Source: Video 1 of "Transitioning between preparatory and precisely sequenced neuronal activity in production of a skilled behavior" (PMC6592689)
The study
The authors use head-mounted miniature microscopes to image a class of premotor neurons in the song nucleus HVC, those projecting to the motor nucleus RA (HVC-RA neurons), in freely moving adult male zebra finches, and ask how their activity relates to singing and other behaviour.

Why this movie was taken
It is an example of the basic recording, a male filmed while a female is presented to elicit courtship song. Left panel: single-photon calcium imaging through a cranial window over HVC, in greyscale. Cre virus injected in RA and Cre-dependent GCaMP6s virus in HVC restrict the sensor to HVC-RA neurons; brighter means higher calcium. Right panel: synchronized colour video of the bird in its cage wearing the tethered microscope, which has a blue LED. Calcium imaging was acquired at 30 frames per second and behaviour at 24; many frames in this file are repeats. No clock or scale bar is visible in the frames supplied; playback speed is not stated.

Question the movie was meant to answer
When, and in which cells, does calcium change in HVC-RA neurons, and how does this relate to what the bird is doing?

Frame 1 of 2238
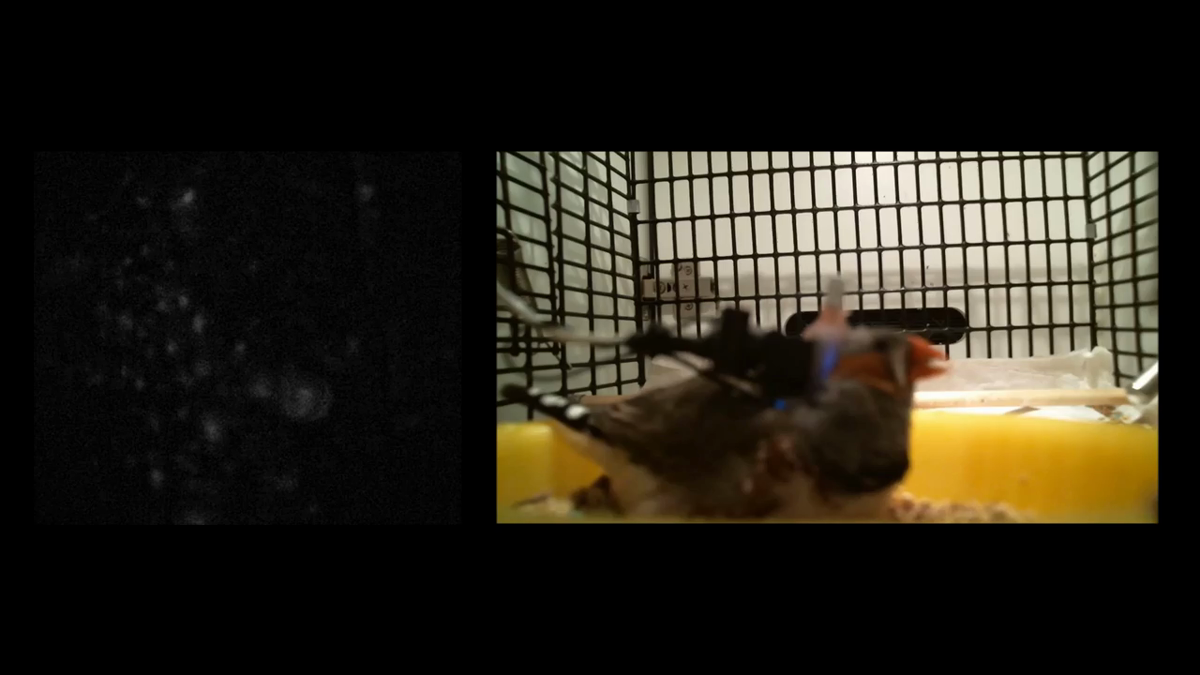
HVC-RA neurons are the premotor output of the male's song circuit: their axons drive nucleus RA, which controls vocal motor neurons and respiratory premotor centres. Electrophysiology in singing zebra finches shows that each of these cells is typically very sparse, firing one brief burst, about 10 ms long, at a fixed moment in the song motif, so different cells together cover the sequence. Each burst opens voltage-gated calcium channels, and GCaMP6s reports the calcium influx as a flash that fades over hundreds of milliseconds or more, far longer than the burst itself. Because Cre arrives retrogradely from RA, the signal should come only from these projection neurons. The experiment asks whether they become active solely during song, or also before it and during other behaviour.

At this moment the population looks quiet: a few dozen labelled spots, probably somata, glow faintly, clustered more densely on one side of the window, and none is strongly lit. One broader, halo-like spot may be a cell or process out of focus, since single-photon imaging collects light from several depths. The male stands low in the cage, carrying the microscope; no female is visible, and a silent still cannot establish whether he is singing. One frame also cannot separate resting fluorescence from weak activity.

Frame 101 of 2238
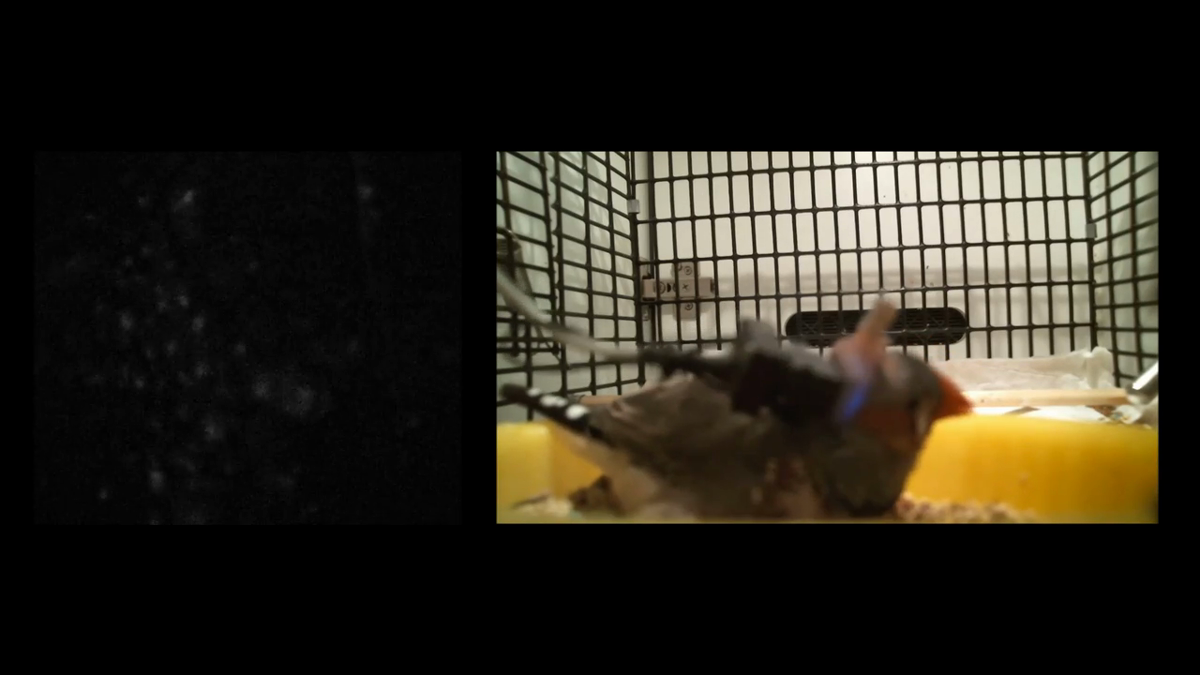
The HVC-RA population stays near baseline while the male shifts from a level posture to a lowered head. The same faint somata persist in place with small flickers. The one exception is an isolated far-side soma that brightens briefly about two-thirds of the way through and fades again, as a single small calcium transient would. The steadiness of the rest suggests most of the glow is resting GCaMP6s fluorescence, though a cell firing at a low rate could look similar. The halo-like spot is dimmer by the end. Calcium may be falling in an out-of-focus cell, but a slight focus or background change could do the same.

His beak is open, closes more, reopens, and looks closed as the head drops. Beak gape changes during song and calls, but also without sound, so these silent frames cannot identify vocalizing. The head movement brings no obvious population response, and the somata barely shift, so motion artefact here is small. This single movement cannot exclude weaker movement-related activity.

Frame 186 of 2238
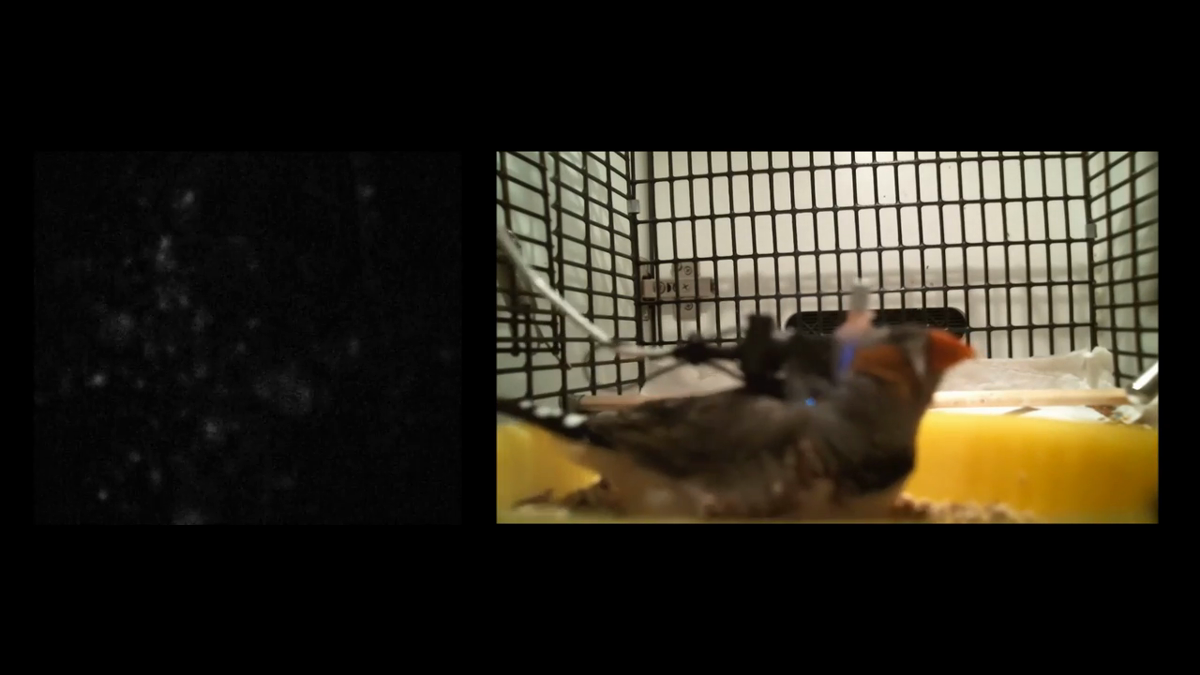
HVC-RA activity stays low overall, but by the end of the interval the brightness has shifted between cells. A soma in the upper part of the dense cluster and one at its lateral edge now stand out, while several neighbours that had been among the brightest have faded. A rise in only some cells is what sparse firing would produce, since a bias shared by all cells should move them together. These changes are small, however, and the remaining spots look softer, so a slight focus or tissue shift as the male moves could also favour some cells over others. If the brightening is calcium, it should fade over the next frames.

The male raises his head, opens his beak, dips again, then lifts head and chest. The second dip, like the first, evokes no population-wide flash, which argues against a strong response to this movement. The halo-like spot recovers partway and then fades again, so its earlier dimming was a fluctuation rather than a steady fall. Whether he is calling remains unknown.

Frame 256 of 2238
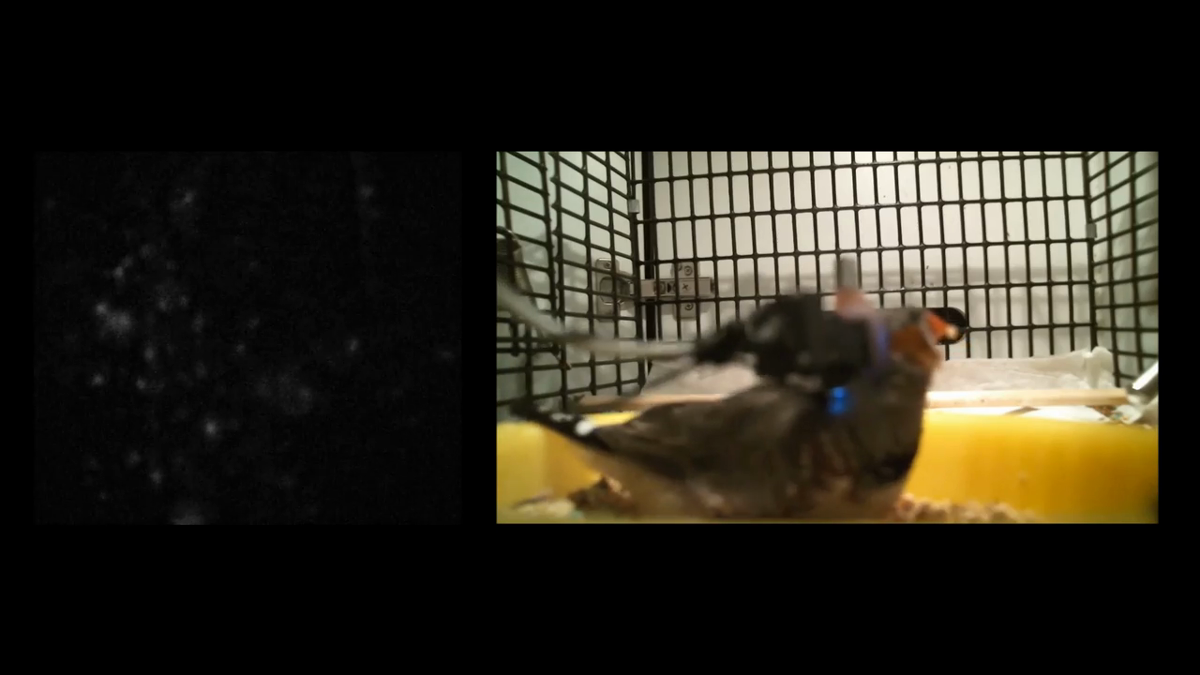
HVC-RA activity is still sparse, but individual cells now rise at different moments while the male becomes more alert. A soma below the dense cluster flares first and fades. Low in the cluster, another then brightens abruptly while most of its neighbours stay faint, and falls to half in about a dozen frames, much like other isolated flashes in this recording. By the end, a small group at the cluster's outer edge is climbing instead. A fast rise, a slower fall and no displacement of the somata fit scattered calcium transients better than head movement. The upper soma picked out earlier has faded, as a calcium transient would.

The male stays low and level, then raises his head and chest and turns his face. As he rises, a dark upright and a latch appear beyond the cage corner while the cage itself stays still, so something outside is being moved. This may be the start of the female's presentation, but she is not visible. His posture fits orienting and does not establish song.

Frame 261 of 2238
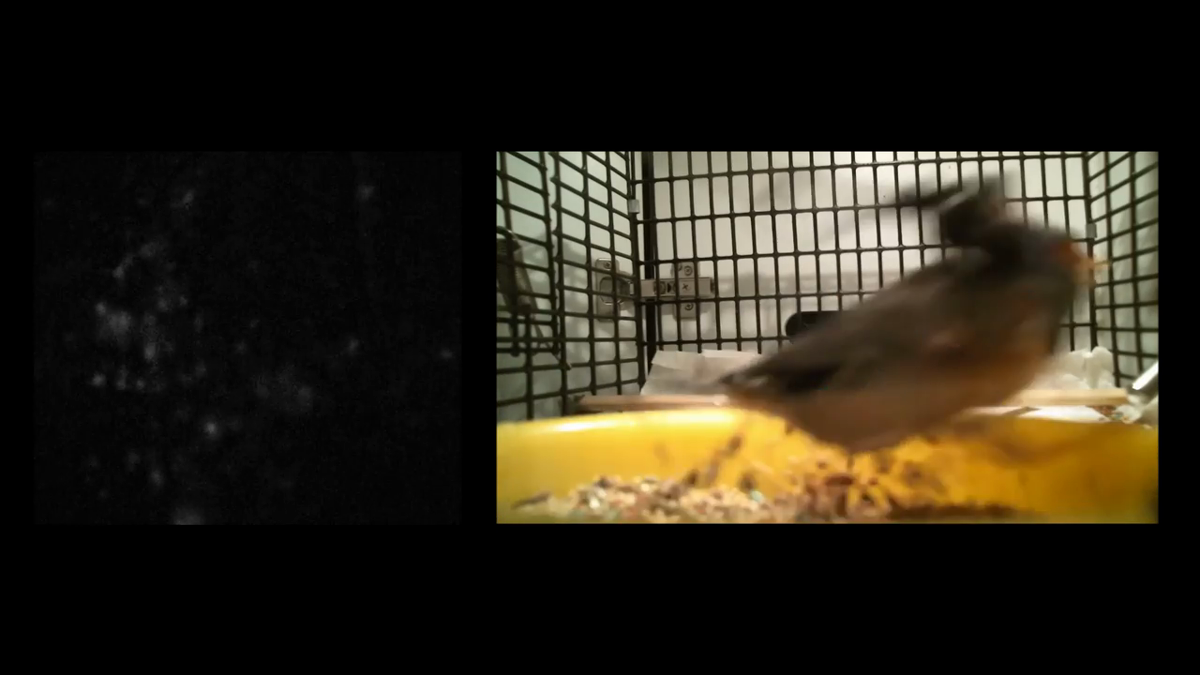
The male launches into a fast whole-body movement, and HVC-RA activity rises only slightly. Within five frames he goes from standing low to springing up and forward, his body and microscope blurred, and seed appears to be kicked up beneath him. Hops and take-off are driven largely by spinal and brainstem motor circuits, so the song pathway need not take part.

The labelled somata keep their positions and most stay faint. A few cells in the outer half of the dense cluster and one deeper in it are brighter than a moment earlier, continuing a climb that began as the latch appeared, before take-off. That timing makes the leap itself an unlikely trigger for all of it. Alertness to the disturbance is a possible cause, though brief blur or focus change during such acceleration could alter single views.

There is no population-wide flash so far. If playback is near real time, only a fraction of a second has passed, and GCaMP6s rises slowly enough that a response to the leap could still be developing. No female is visible, and the movement gives no sign of song.

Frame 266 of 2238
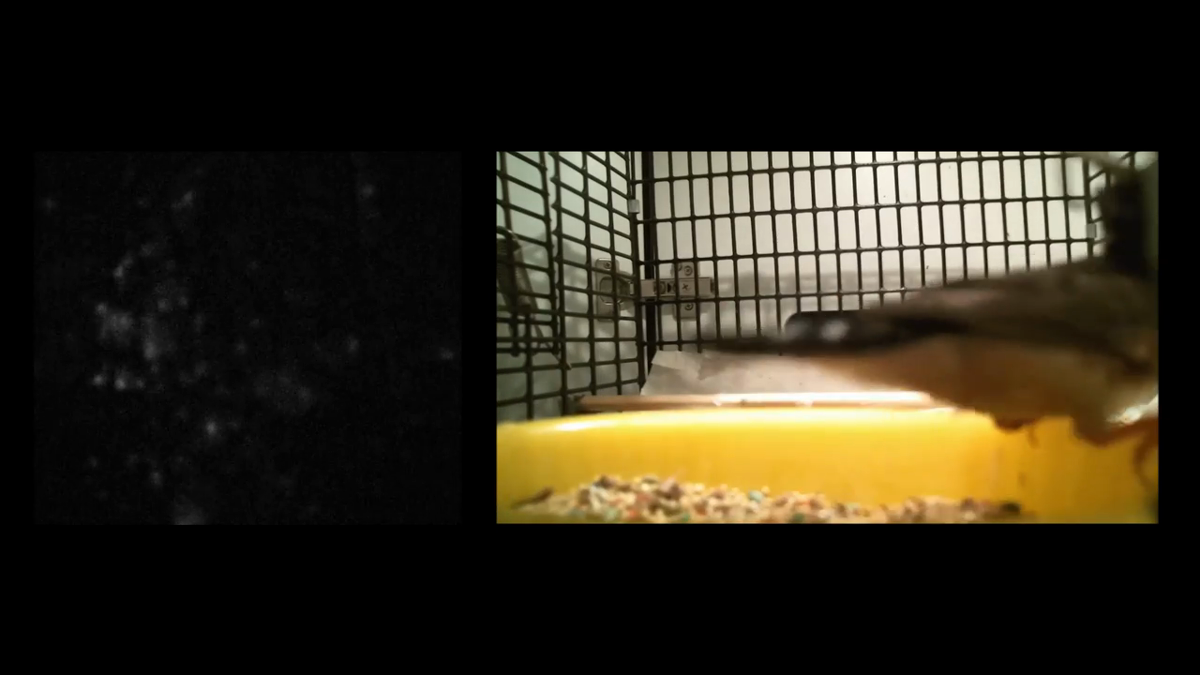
The leap carries the male forward out of the seed dish, while a small group of HVC-RA neurons keeps brightening without a strong surge. His body stretches nearly level with the tail trailing and the toes at or near the far rim, and his head and microscope are almost out of view. He moves away from the corner where the latch appeared, so he could be retreating from that disturbance or approaching something unseen. No female is visible, and the posture gives no evidence of song.

Within the dense cluster, the deeper soma that stood out during the spring is near its peak, a soma in the cluster's lower row joins it, and the outer-edge group stays lit. Separate somata at the lower margin and on the far side are also starting to rise. Because these cells change together with their positions fixed and outlast the blur, a modest calcium rise is now likelier than noise alone. It remains far weaker than a population flash, and orienting or alarm could account for it as well as the movement could.

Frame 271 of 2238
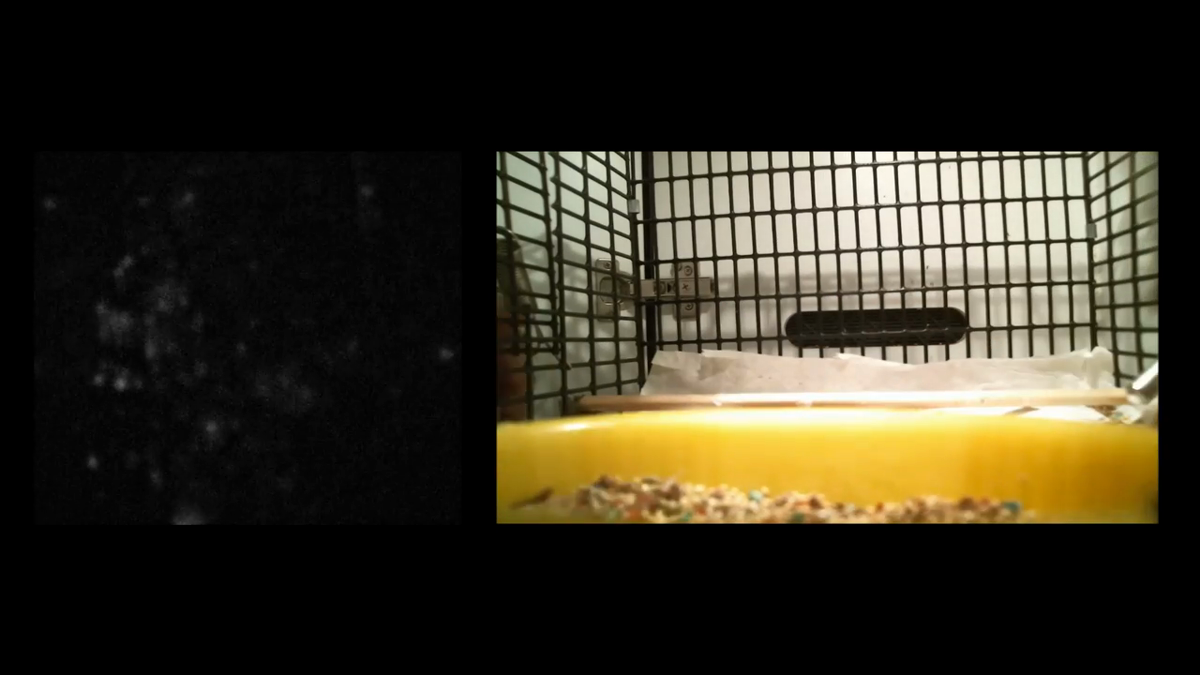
The male completes his exit from the seed dish as a weak rise spreads through a few HVC-RA neurons. One foot reaches the rim as his chest tips down and his tail rises, and then he is out of view. A blurred, reddish-brown shape now appears beyond the cage side he left, possibly an experimenter's hand. This modestly favours retreat from a disturbance over approach to something unseen. No female is visible.

The somata keep their positions. One at the lower margin of the labelled field and one isolated on the far side brighten steadily through successive views, a small cell beyond the cluster's upper outer edge does the same, and the lower row of the cluster stays raised. The brightest one below the dense cluster softens meanwhile. Steady rises in separate parts of the field look like real calcium, although the amount is small. The field as a whole is only about a tenth brighter than before the leap. With the bird hidden, later calcium changes cannot be matched to his posture or beak.

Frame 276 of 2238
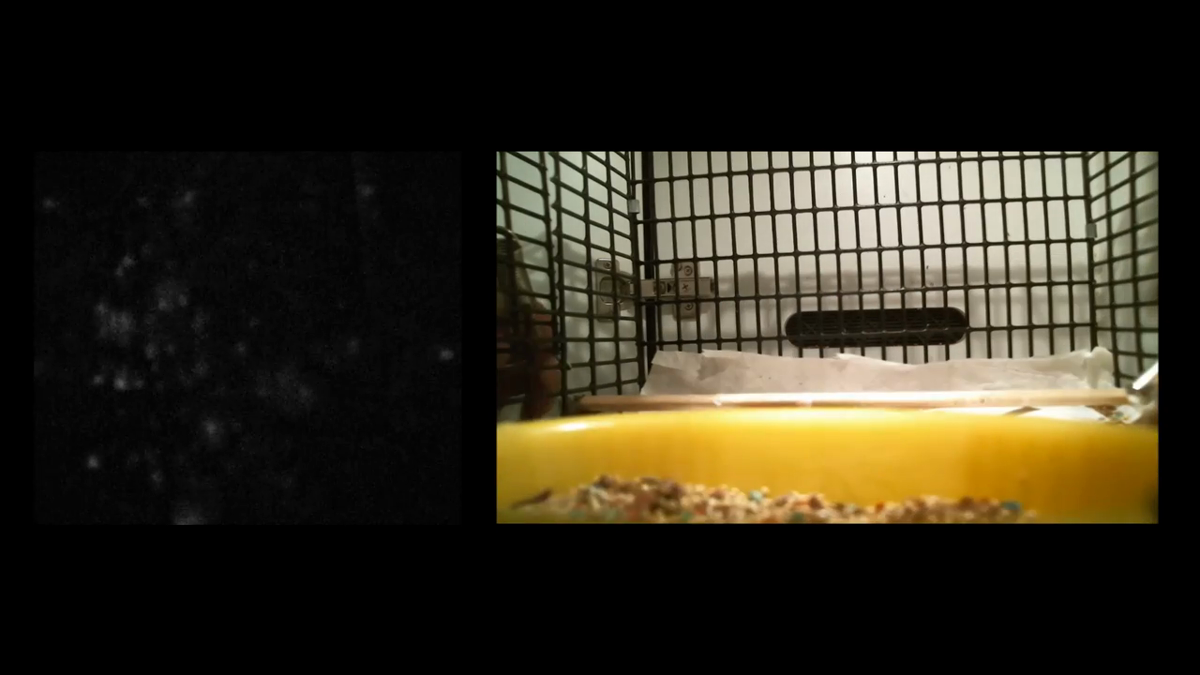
HVC-RA activity shows only a weak, delayed rise after the leap, and it is already levelling off. The field is slightly brighter than before take-off, and the cells at the outer edge of the dense cluster are now dimming. If playback is near real time, only a few tenths of a second have passed since take-off, but GCaMP6s should by now have begun to report any strong, shared burst. The leap therefore did not recruit the population strongly, though a few cells rose around it. Since some began to climb before he took off, alertness to the disturbance could explain them as well as movement.

The somata at the lower margin and on the far side stay bright rather than reversing at once, which makes small calcium rises in those two cells convincing. The halo-like spot has faded again.

The reddish-brown shape beyond the cage side is larger and now has finger-like bands, making an experimenter's hand more likely and fitting the male's departure as retreat. He is still hidden and no female is visible, so courtship or song cannot be judged.

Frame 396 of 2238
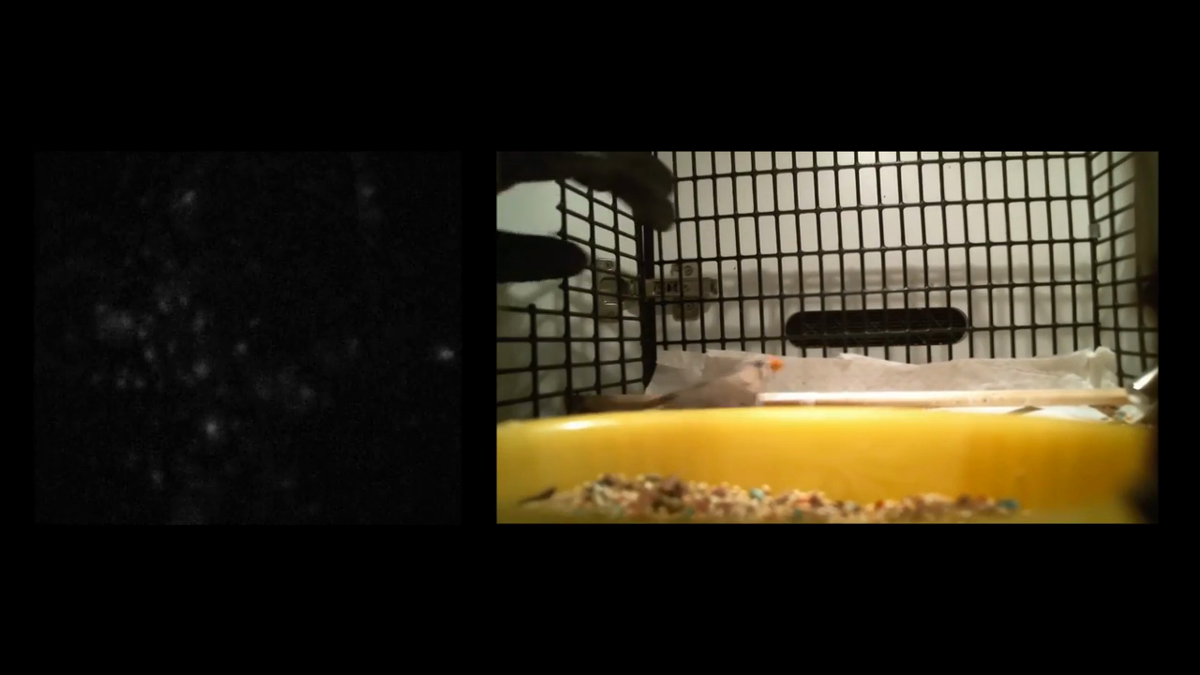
HVC-RA neurons keep firing sparsely as the courtship stimulus arrives. The soma at the lower margin of the labelled field brightens further, then fades over a few tens of frames as a calcium transient would, while the isolated far-side soma dims partway and recovers, staying lit to the end. Other cells brighten in turn: first one or two low in the field, then a soma deep in the dense cluster, which rises well above its neighbours and has partly faded by the end. Nearby cells do not share that last rise, and the soma below the cluster stays bright alongside. No population-wide sequence is apparent.

The male reappears at the opposite side, cheek patch and microscope visible, while a hand works at the cage wall and opens it. The hand then brings in a second bird and lets it go just before the end. This pale-headed bird, with no visible cheek patch or microscope, crosses beyond the dish and is probably the female. The deep-cluster rise peaks before she is visible, though he may already have seen or heard her. Retreat from the hand still fits his leap. Song remains unestablished.

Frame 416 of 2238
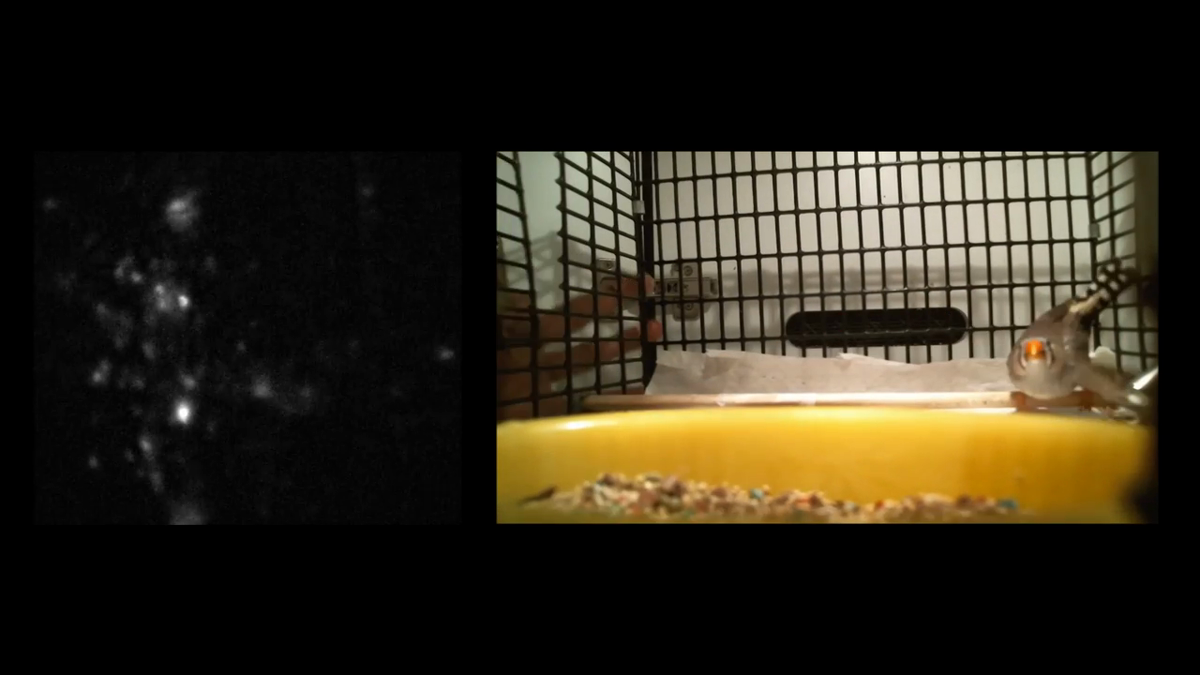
HVC-RA neurons now show their first strong, multi-cell activation, shortly after the probable female enters. The population is still dim as she starts across the cage. Part of the dense cluster then rises faintly, a soma just below it flares, and another in the cluster and the broad spot above follow. Most remain bright together, as expected if brief bursts at different times leave overlapping slow GCaMP6s signals. The exact firing order is therefore unresolved. The flaring soma lies beside the one previously brightest there, so a different cell has probably been recruited. The isolated far-side soma neither shifts nor brightens, which argues against a field-wide motion or illumination change.

Her orange beak and plain grey cheek, with no microscope, strengthen the female identification. She turns with tail raised while a hand returns to the cage side. The male is out of view, so the activity could accompany song, calling, song preparation or arousal; her presence alone cannot distinguish these.

